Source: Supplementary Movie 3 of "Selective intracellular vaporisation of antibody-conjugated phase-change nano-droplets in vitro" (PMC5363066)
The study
The authors make nano-droplets (mean about 140 nm) with a liquid perfluorocarbon core and a phospholipid shell, designed to turn to gas under ultrasound. They attach the antibody 9E5, which recognises epiregulin on the cell surface, and test the droplets with ultrasound on cultured human cancer cells.

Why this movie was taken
It is part of the high-speed imaging of droplet-treated cells during ultrasound. The label reads 9E5-conjugated PCND (phase-change nano-droplet), DLD1 cell (human colonic adenocarcinoma, high epiregulin), 0.25 Mfps (4 µs per frame). Cells were incubated with droplets for 3 h and washed. Single panel, greyscale transmitted light, 60x oil objective on an inverted microscope; no fluorescence is shown, and this imaging cannot locate the droplets. The ultrasound in this set-up is one burst of 100 cycles at 4 MHz (25 µs), peak negative pressure 1.5 MPa; its onset on the clock is not stated. A text box covers part of the opening view. Clock in µs; scale bar 50 µm.

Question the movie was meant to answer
What, if anything, happens to the shape and integrity of a droplet-treated cell during and just after an ultrasound burst?

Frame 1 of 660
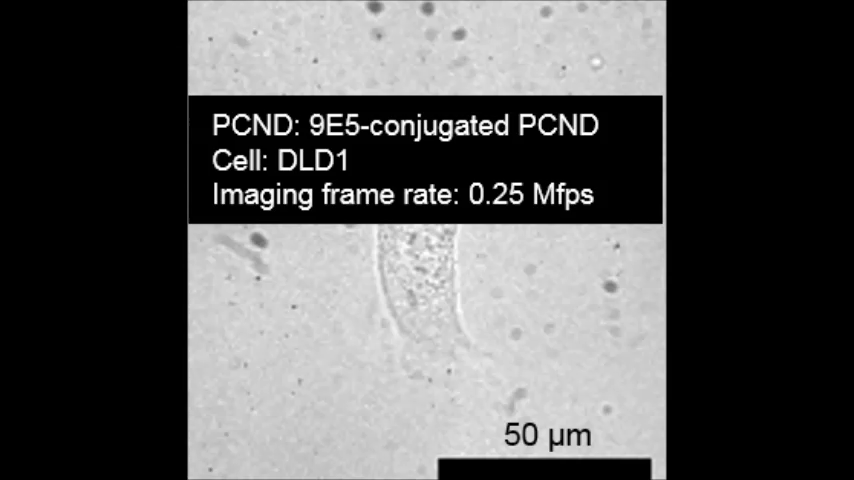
A single DLD1 colon adenocarcinoma cell lies spread on the substrate, and the part left uncovered by the label looks intact. Its margin is smooth and continuous along both sides, its granular cytoplasm, probably mitochondria, vesicles and other organelles, fills a body roughly 18 µm wide, and one end thins into a faint, flat skirt that is probably a lamella gripping the substrate. Contrast here comes only from refraction at the cell edge and organelles, so membrane permeability cannot be read directly.

DLD1 cells display epiregulin, an EGF-family growth factor made as a membrane-anchored precursor, and 9E5 on the droplets should bind it. After 3 h, droplets could sit on the surface or have been taken up by endocytosis; at about 140 nm they are too small to identify here, and the dark spots around the cell cannot be assumed to be droplets.

A bare lipid bilayer ruptures at about 2-4% area strain, but the plasma membrane of a cell holds reserve area that lets its apparent area grow far more (PMC8564416), and the actin cortex beneath resists deformation. The burst tests whether perfluorocarbon boiling into gas, expanding and oscillating, outruns those reserves. Over microseconds the cell can respond only mechanically, since active cytoskeletal remodelling and membrane repair take seconds or longer. No gas bubble or cell damage is evident yet.

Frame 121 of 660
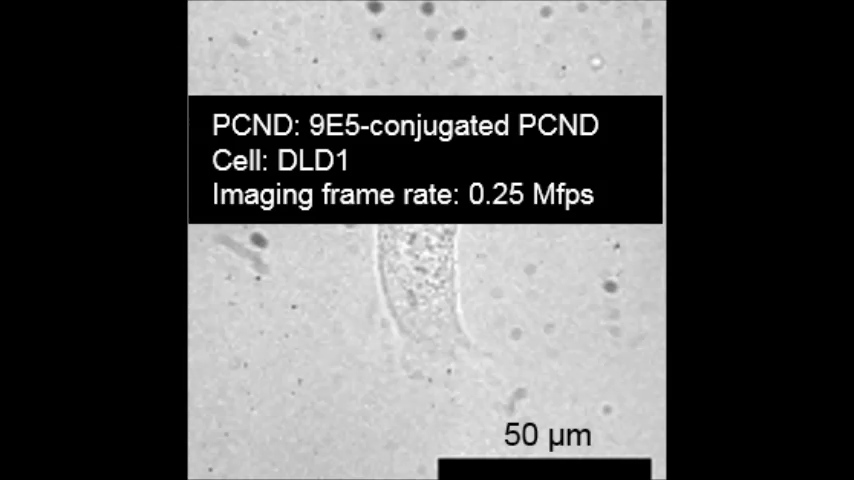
The DLD1 cell shows no mechanical response in this interval: the visible part of its margin keeps the same smooth contour, the granules in its cytoplasm hold their positions, and the thin skirt at its end neither retracts nor tears. No gas pocket appears in or beside the cell, so nothing suggests that the perfluorocarbon has begun to boil, although the part of the cell under the label cannot be checked.

This stillness says little about how well the membrane and cortex withstand ultrasound. The label is still up and no running clock is visible, so this is probably a held opening image, and these frames should not be counted as 4 µs steps of cell behaviour. Even if real time were passing, a cell before the burst would look motionless on this scale. The view is best used as the resting shape against which later deformation can be judged.

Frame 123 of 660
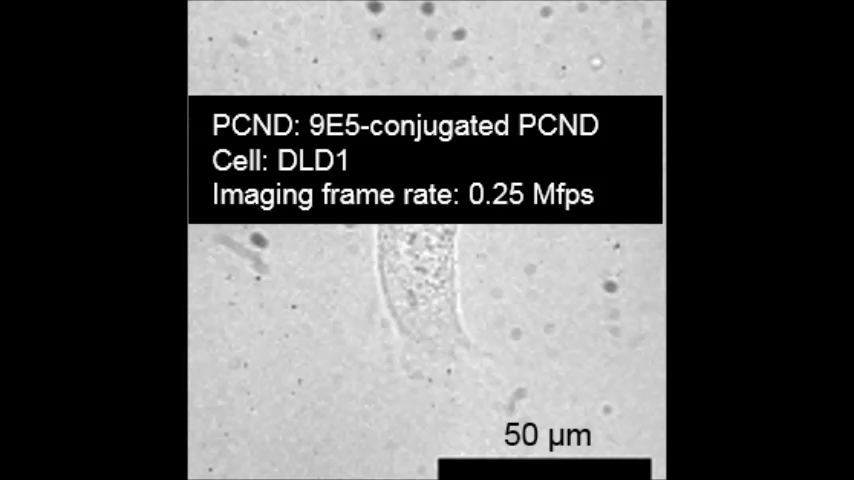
The DLD1 cell remains at mechanical rest: its exposed margin, cytoplasmic granules and thin terminal skirt match the previous view, and no gas pocket has opened in or beside it. The dark bodies around it also hold their places, but they may be dirt in the optics rather than particles in the medium, so they cannot show whether the fluid beside the cell is quiet.

With the label still up and no clock running, this is probably the same held image, so the stillness tells us nothing about whether the membrane and cortex can resist the burst. Nor does it show that the droplets stayed liquid under ultrasound, because nothing indicates that the pulse has arrived.

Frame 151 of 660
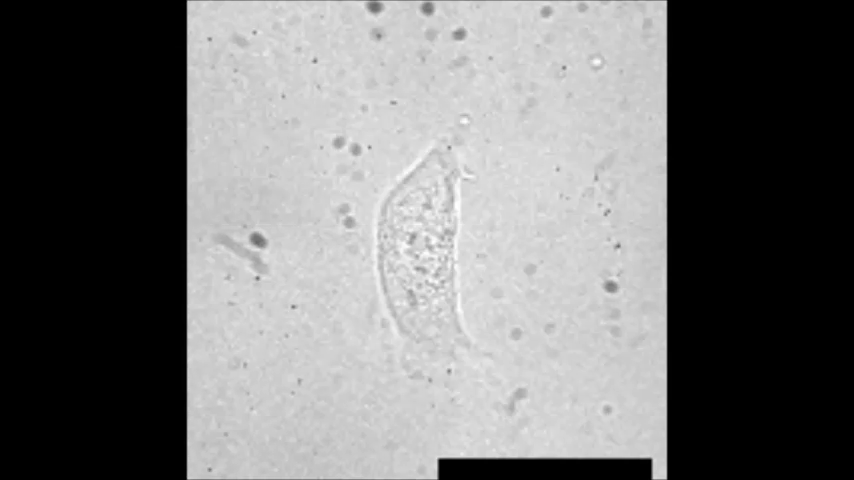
With the label gone, the whole DLD1 cell can be checked, and it is intact and at rest: an elongated body about 48 µm long and 18 µm wide, bounded by an unbroken refractile margin. Granular cytoplasm fills the middle, while a clearer rim under the membrane, most obvious along the curved side, is probably organelle-poor cortex or thin cell edge. The newly exposed end tapers to a point, with a short spur beside it that could be a retraction fibre or small protrusion. The two tapered ends suggest an adherent, polarised cell under some tension, the state in which the burst will load it.

No gas pocket lies in or against the cell. The small bright sphere off its tip cannot be called a vaporised droplet, because that area was hidden before and a similar one already sat far from the cell. The part visible earlier has not changed, and no clock is running, so this remains the pre-response baseline.

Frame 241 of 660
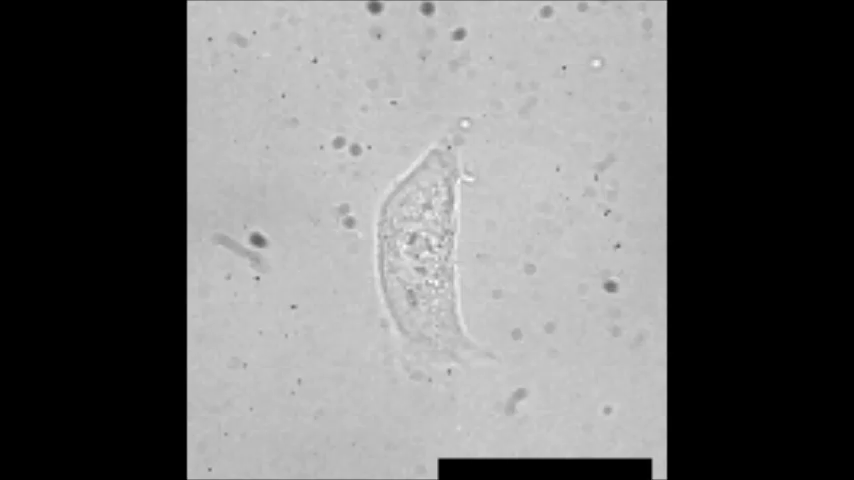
The DLD1 cell stays intact through the first real steps of the recording, with no gas pocket in or against it. The clock now reads −16, then −12, then −8 µs, so the opening view was one held exposure and the present one is probably −4 µs. The cell keeps its crescent outline, and its margins, larger dark inclusions and thin tail hold their places to within about 0.1 µm. Its granules look coarser, but the whole field changes in brightness and texture, so this does not show organelle damage or vaporisation.

The bright sphere off the tip shifts steadily toward the cell, by about 0.7 µm in 12 µs, and the spur moves by a similar amount in the same direction, while the cell and the surrounding dark spots stay put. Diffusion or motor transport would be far too slow for such a step, and a shift of the whole image would have carried the cell too. An acoustic push on loosely held structures, or an optical shift that affects only out-of-focus objects, could explain it. The dark spots may be dirt in the optics. Time zero need not mark ultrasound onset, so resistance to the burst remains untested.

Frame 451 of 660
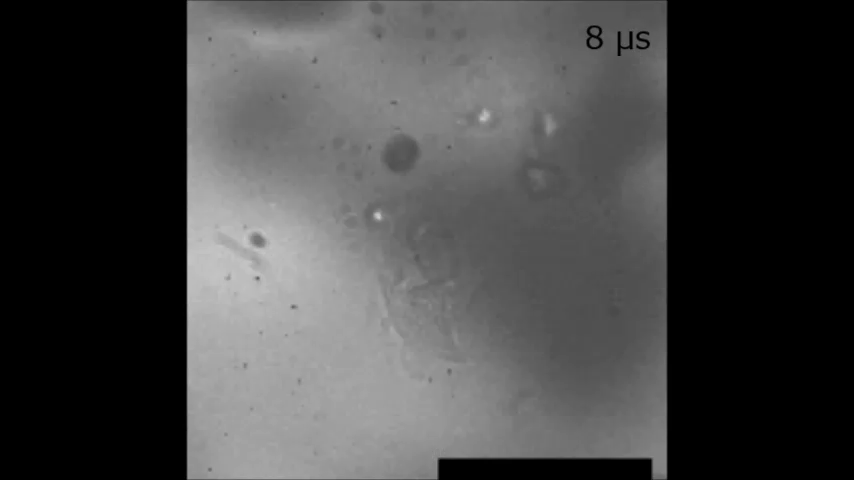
Cavitation overwhelms the tapered end of the DLD1 cell within one 4 µs step. The cell is intact at 0 µs, but by 4 µs strongly refractile, irregular bodies up to about 14 µm long, almost certainly gas cavities, crowd that end and the medium beyond, a rounder bubble about 11 µm wide lies at the straight flank, and one about 25 µm wide sits beyond the opposite end. By 8 µs most of these have collapsed or moved away, leaving a few bubbles, including one about 9 µm wide near the former tip. The tip and adjacent body are not recognisable there. The rest is a faint, creased body, although part of its curved margin and the flat skirt at the opposite end still lie close to their old positions. Bubble expansion, collapse and the resulting flow probably deformed and may have torn the membrane and cortex; overlying shadows hide some of the cell, so displacement or defocus may contribute.

Droplet vaporisation probably seeded this, but a 140 nm droplet should yield gas under 1 µm wide, so these cavities imply merging or ultrasound-driven growth. Bubbles also lie away from the cell, so neither a surface nor an internal origin can be assigned. With 16 acoustic cycles per step, the initial rupture goes unseen. Many dark spots stay fixed through this violent motion, supporting dirt in the optics.

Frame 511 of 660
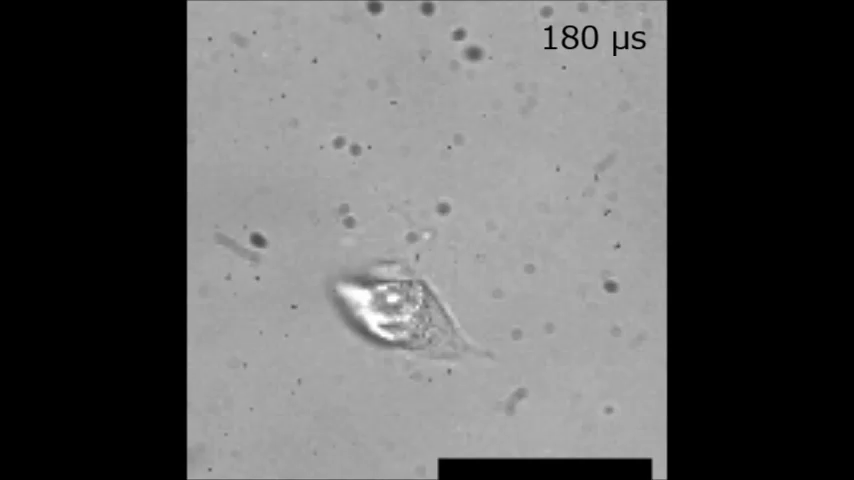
The DLD1 cell has held together as one body, but it has been torn or peeled loose at one end and thrown back on itself. Shadows, probably from large gas bodies out of focus, nearly hid it at 16 µs, when only faint texture over its old site was visible and no bright flank stood outside its old margin. The heaping therefore probably came later, before 180 µs, by which time the shadows have gone and no obvious large bubble remains. The clock skips that interval, so collapse, recondensation and drift out of view cannot be separated.

The tapered half is missing from its old position, where only faint threads remain, while the opposite end still ends in a thin tail, probably an adhesion that held. The projected cell area has fallen by roughly 40%, and a bright, thick flank stands about 12 µm outside the old curved margin, suggesting that cytoplasm was heaped up and lifted from the substrate. Bubble-driven flow probably did this, perhaps with recoil of the tensed cytoskeleton, since myosin contraction is far too slow.

Two dark bodies about 4 µm wide are new, one on the vacated ground and one beyond the former tip; they could be residual gas, cell fragments or moved debris. Strong refraction suggests that much cytoplasm is retained, though the membrane may still be leaky.

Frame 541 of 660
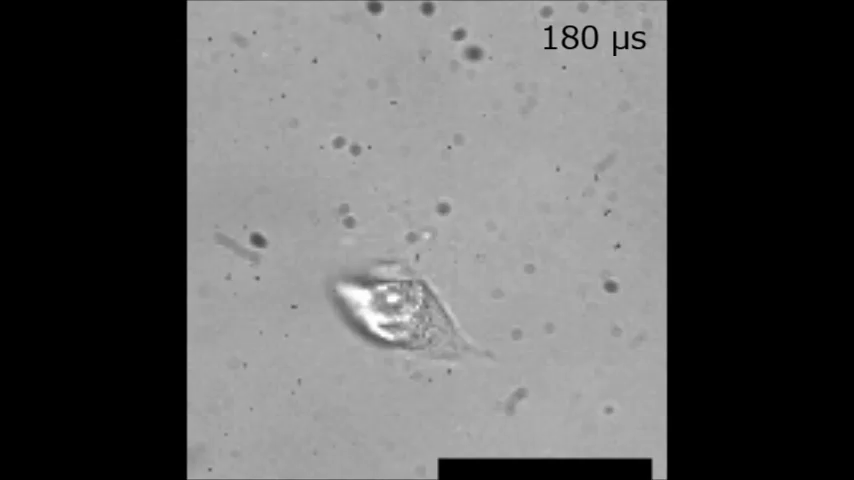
The DLD1 cell shows no further change: the clock still reads 180 µs, and the heaped flank, inner granules, thin tail and faint threads where the tapered half used to lie are all the same. This is probably one exposure held on screen, so no biological time has passed, and the stillness cannot show that the cell has settled, stopped recoiling or begun to recover.

The deformed shape has outlasted the 25 µs pulse, whose end must fall well before 180 µs if it began near the first bubbles. Whether the cell would later relax is unknown. In other cells, membrane pores reseal over seconds to minutes, with calcium entry and vesicle fusion taking part (PMC9031838), so repair could hardly have progressed by now.

The body holds together, but that says nothing of viability or permeability, which would need a dye or later imaging.

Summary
DLD1 cells display epiregulin, so 9E5 should hold droplets on the surface or promote their uptake; the droplets were not resolved. Ultrasound can boil their perfluorocarbon, and expanding gas then strains membrane, cortex and adhesions faster than the cell can actively respond. From −16 to 0 µs the cell stayed spread, intact and about 48 µm long. By 4 µs, irregular cavities, almost certainly gas, crowded its tapered end and the nearby medium, and rounder bubbles lay at its flank and beyond its other end. By 8 µs fewer discrete bubbles remained, and only a faint, creased body was recognisable, with some margin and skirt at the opposite end still in place beneath shadows, probably from out-of-focus gas; at 16 µs the shadows nearly hid it, and no displaced flank could be detected. At 180 µs the shadows had gone. The tapered half had left its place, its former end lying about 28 µm from the nearest part of the body. The cell was now shorter, covered roughly 40% less area, was probably thicker, and stood about 12 µm beyond its old curved margin, while its opposite tail held. Bubble-driven flow most likely tore or peeled it, perhaps helped by elastic recoil.

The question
The movie answers this partly. Shape is clear: the cell is intact at −4 to 0 µs (frame 241 and after), overrun by cavities at its tapered end at 4 µs, partly obscured at 8 µs (frame 451), and folded or heaped toward one surviving attachment at 180 µs (frames 511 and 541). Most of the heaping probably fell between 16 and 180 µs, which the clock skips, so its path is missing. Integrity is less clear. One end detached or tore and the body held together, but membrane rupture, leakage and death cannot be read without a dye. In a companion 1 µs-per-frame movie of another DLD1 cell with 9E5 droplets, gas brightened within the cell outline by 1 µs and became a mass about 28 µm wide at 2 µs; at 50 µs that cell was stretched but still spread. Cavitation on this timescale therefore recurs, but the final shape varies. Neither movie has a control, so they cannot show that 9E5, or droplets rather than other gas nuclei, caused it.

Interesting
1. The thin tail ends almost where it did before the burst, although the other end was displaced. Strong or sheltered adhesions could explain this, as could cavitation nearer the free end. I am confident of the anchoring, not its cause. Paxillin imaging before and after bursts, with bubble positions recorded, would separate these.

2. The displaced body contains a rounded, ring-like structure with a bright centre. It could be a shifted nucleus, a vacuole, trapped gas or a lensing effect of the thickened cell. My confidence is low. A nuclear stain and a focus series would distinguish them; gas should also respond to a second pulse.

3. Two dark bodies about 4 µm wide, one beyond the cell's former tip and one on the ground its tapered half vacated, are new at 180 µs, unlike the fixed spots that are probably dirt. They could be residual gas, torn cell fragments or moved debris. I am confident they are new, not what they are. Membrane and cytoplasmic labels, with continuous imaging from 16 to 180 µs, would test this.

